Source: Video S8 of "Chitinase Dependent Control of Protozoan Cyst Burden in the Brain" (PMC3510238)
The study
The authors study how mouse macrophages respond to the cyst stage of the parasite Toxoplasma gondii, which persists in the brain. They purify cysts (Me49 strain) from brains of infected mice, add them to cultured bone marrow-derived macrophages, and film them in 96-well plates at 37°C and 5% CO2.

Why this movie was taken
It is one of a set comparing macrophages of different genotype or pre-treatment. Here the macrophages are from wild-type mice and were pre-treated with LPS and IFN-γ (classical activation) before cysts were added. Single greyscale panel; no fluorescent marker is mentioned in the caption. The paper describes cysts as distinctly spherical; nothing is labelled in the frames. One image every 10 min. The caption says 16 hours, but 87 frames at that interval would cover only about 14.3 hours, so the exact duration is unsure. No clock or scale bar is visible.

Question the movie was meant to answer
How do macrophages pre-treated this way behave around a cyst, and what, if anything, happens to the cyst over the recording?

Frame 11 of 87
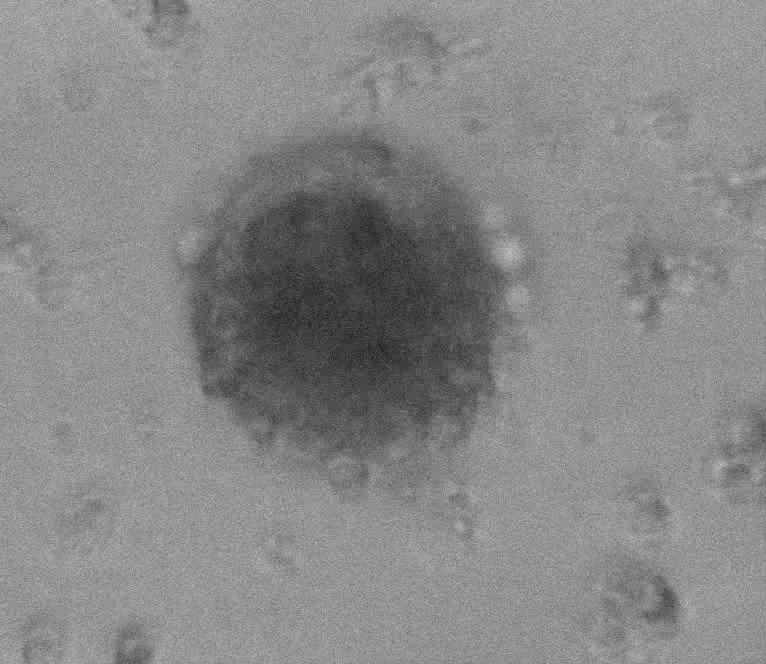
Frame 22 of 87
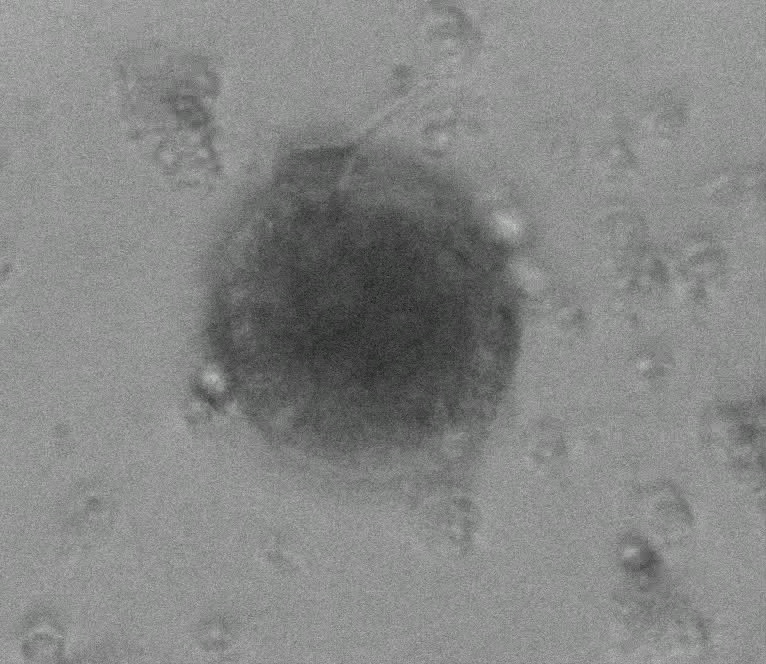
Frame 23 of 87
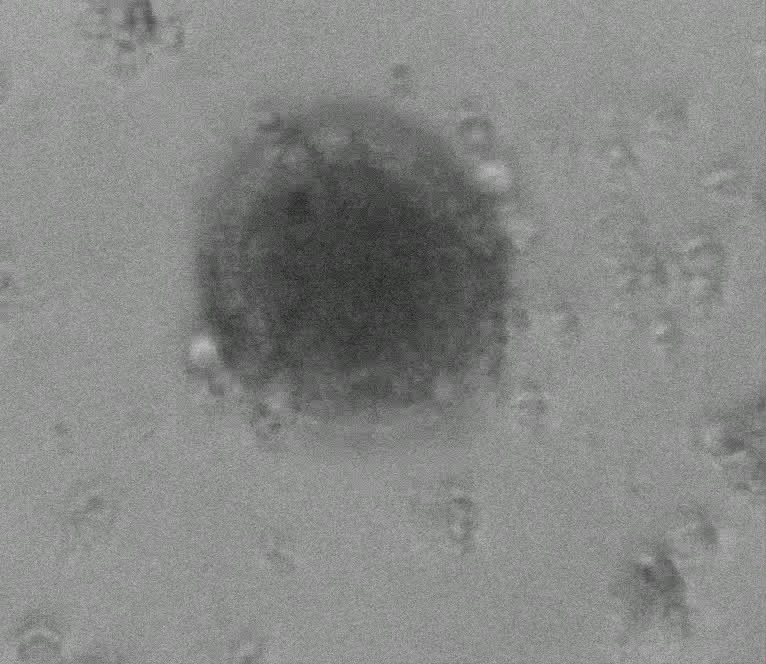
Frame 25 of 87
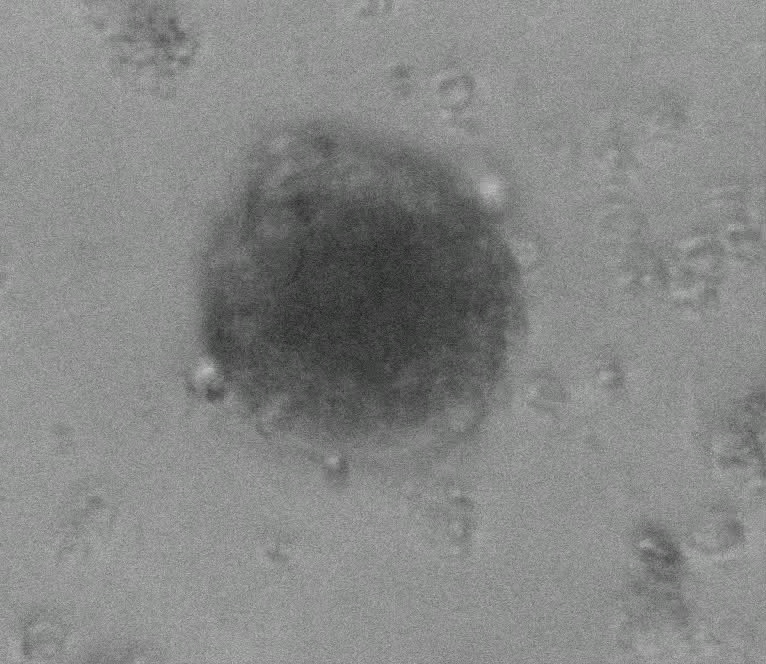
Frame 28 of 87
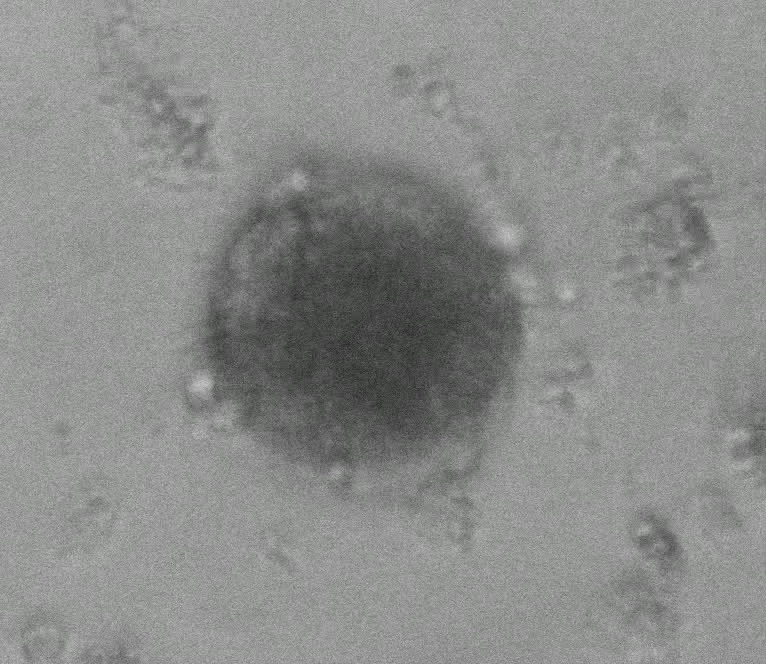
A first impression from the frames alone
The cyst moves in a one-sided sawtooth: fast jumps toward the upper margin, slower slips back. Frames: the large shifts at 10-11, 22-23, 47-48 and 65-66 mostly go toward the same pole, each within about one interval. The cyst then drifts partway back over 20-30 minutes, while dish landmarks stay put and wall-attached bodies travel with it. A bulge, sheet or rounded body was at that pole before several of the jumps. Inference: this fits stick-slip loading, in which an anchored macrophage builds tension, contracts, then loses grip or is opposed by elastic tethers. If so, cells that cannot engulf the cyst still load its wall repeatedly. Fluid flow or stage drift should not favour one pole or respect the timing of coat bulges.

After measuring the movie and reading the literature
Parasite cyst is shifted about among macrophages
One Toxoplasma cyst among activated macrophages makes four sizeable shifts towards the same side while the dish stays still, probably because cells move it, but only one of the four shows the proposed fast-jump, slow-return pattern.

Only one of the four named jumps has the proposed fast-jump, slow-return form, and the tests that would show wall loading (force, strain, myosin inhibition, inert beads, faster sampling) cannot be run on these movies. What remains is simpler: one cyst among LPS/IFN-γ-treated macrophages is displaced several times while the dish stays still.

That displacement is real. The cyst's fitted radius is constant at 156.7 ± 1.6 px, its centre rises by 27, 39, 27 and 25 px at 10-11, 22-23, 47-48 and 65-66, and the background shifts by at most one pixel at those intervals.

The one-sidedness is suggestive. Template tracking gives 8 up and 2 down steps above 0.1 radius, but circle fitting gives 11 up and 12 down above 10 px. With the axis chosen from the data, p runs from 0.035 to 0.15 across trackers. The returns mostly fail: the first jump holds for 80 min, the third ends a four-interval climb, and the fourth is not reversed.

The best clue to cause is one event. A cell cap with a straight process sits on the upper margin in frames 18-22 and the process is gone at 23, when the cyst has jumped. But the process points up and right, while the cyst moves up and slightly left. Bodies sit near that margin in most later frames, so their presence before a jump means little.

Other movies favour cells as movers, without supporting a direction. Steps over 0.15 radius number 0 of 74 without macrophages (S2), 4 of 86 here, 41 of 86 in S7 and 53 of 66 in S5. Neither S5 nor S7 has a significant bias (p 0.20, 0.85). Against a macrophage cause for upward bias, S2 itself drifts upward in its first 20 frames (net 0.79 radius over the movie), then becomes nearly still, with a largest step of 0.07 radius. It is one smaller cyst, and the surroundings could not be registered well.

I infer irregular tugging or nudging by attached cells, about 70% likely, with stick-slip about 15%. Rolling and lower-tether release remain open.

The source paper already reports macrophages pulling at cyst walls, including under allosamidin when most cysts survive; its Figures 4, 5, S6 and S7 plot no cyst motion. Macrophages also fold fungal hyphae mechanically. What is left as new is a measured displacement of one cyst under classical activation, a modest extension.

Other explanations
1. Undirected pushing, pulling and rolling by several cells: about 50%, a version of the best explanation. For: large downward and sideways moves too (72-73 down 23 px, 74-75 left 19 px), lag-1 autocorrelation only -0.15. Against: vertical SD 10.5 vs 6.6 horizontal; upward bias by template.
2. Stick-slip loading by an anchored upper cell: about 15%. For: 22-23. Against: 3 of 4 jumps lack the stated return.
3. Release of a lower tether with recoil or rolling: about 10%. Rim-attached bodies cannot exclude rolling about the horizontal axis. Not tested.
4. Flow, settling or plate handling: about 15%. For: S2 drifts upward in its first 20 frames without macrophages. Against: landmarks are still at the S8 jumps, which occur late, at 48 and 66 as well as early; S2 is nearly still after frame 20. Brightness changes do not correlate across S6, S7, S9 (0.01-0.05), a weak test since shared timing of motion was not tested.
5. Stage, splice or focus artefact: about 5%. Background 0-1 px, constant radius. A change of cyst height under oblique light was not measured.

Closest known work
Nearest: PMC3510238 (source, passages opened). Same: macrophages pull on cysts, including cysts that survive under allosamidin. Left as new: measured displacement of one cyst with LPS/IFN-γ cells, and a tentative side bias.
PMC8053999 (passages opened): macrophages fold C. albicans hyphae using actin and myosin II. Same: force on a target hard to engulf. Differs: internalised hyphae.
PMC3791455 (passages opened): filopodia hold surface-bound E. coli; lifting needs a lamellipodium. Differs: micron-scale bacteria, no inward movement by filopodia.
PMC1913848 (Kress 2007; not available, title only): filopodia pull with discrete steps. Content unchecked.
PMC6946705, PMC8585483 (abstracts in search only): microparticle traction force measurement; direct force data, deformable particles.

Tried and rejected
Stage jump or splice (rejected). Coat growth mimicking centre motion (rejected). Shared brightness timing across wells (none; weak). First S5/S7 tracking hit its search limit; rerun with a wider window, no limit hits. S7 cumulative position is unreliable: net displacement differs between a check (-0.32, -0.32 R) and a check (+0.85, +0.25 R), so only its step sizes are used. Its disc-filter track gave horizontal skew 0.92, not seen by template (0.14). Disc filter failed in S2 and S5. S2 background registration with small windows was unreliable, so its early drift is not corrected. One statistics script crashed and was rerun.

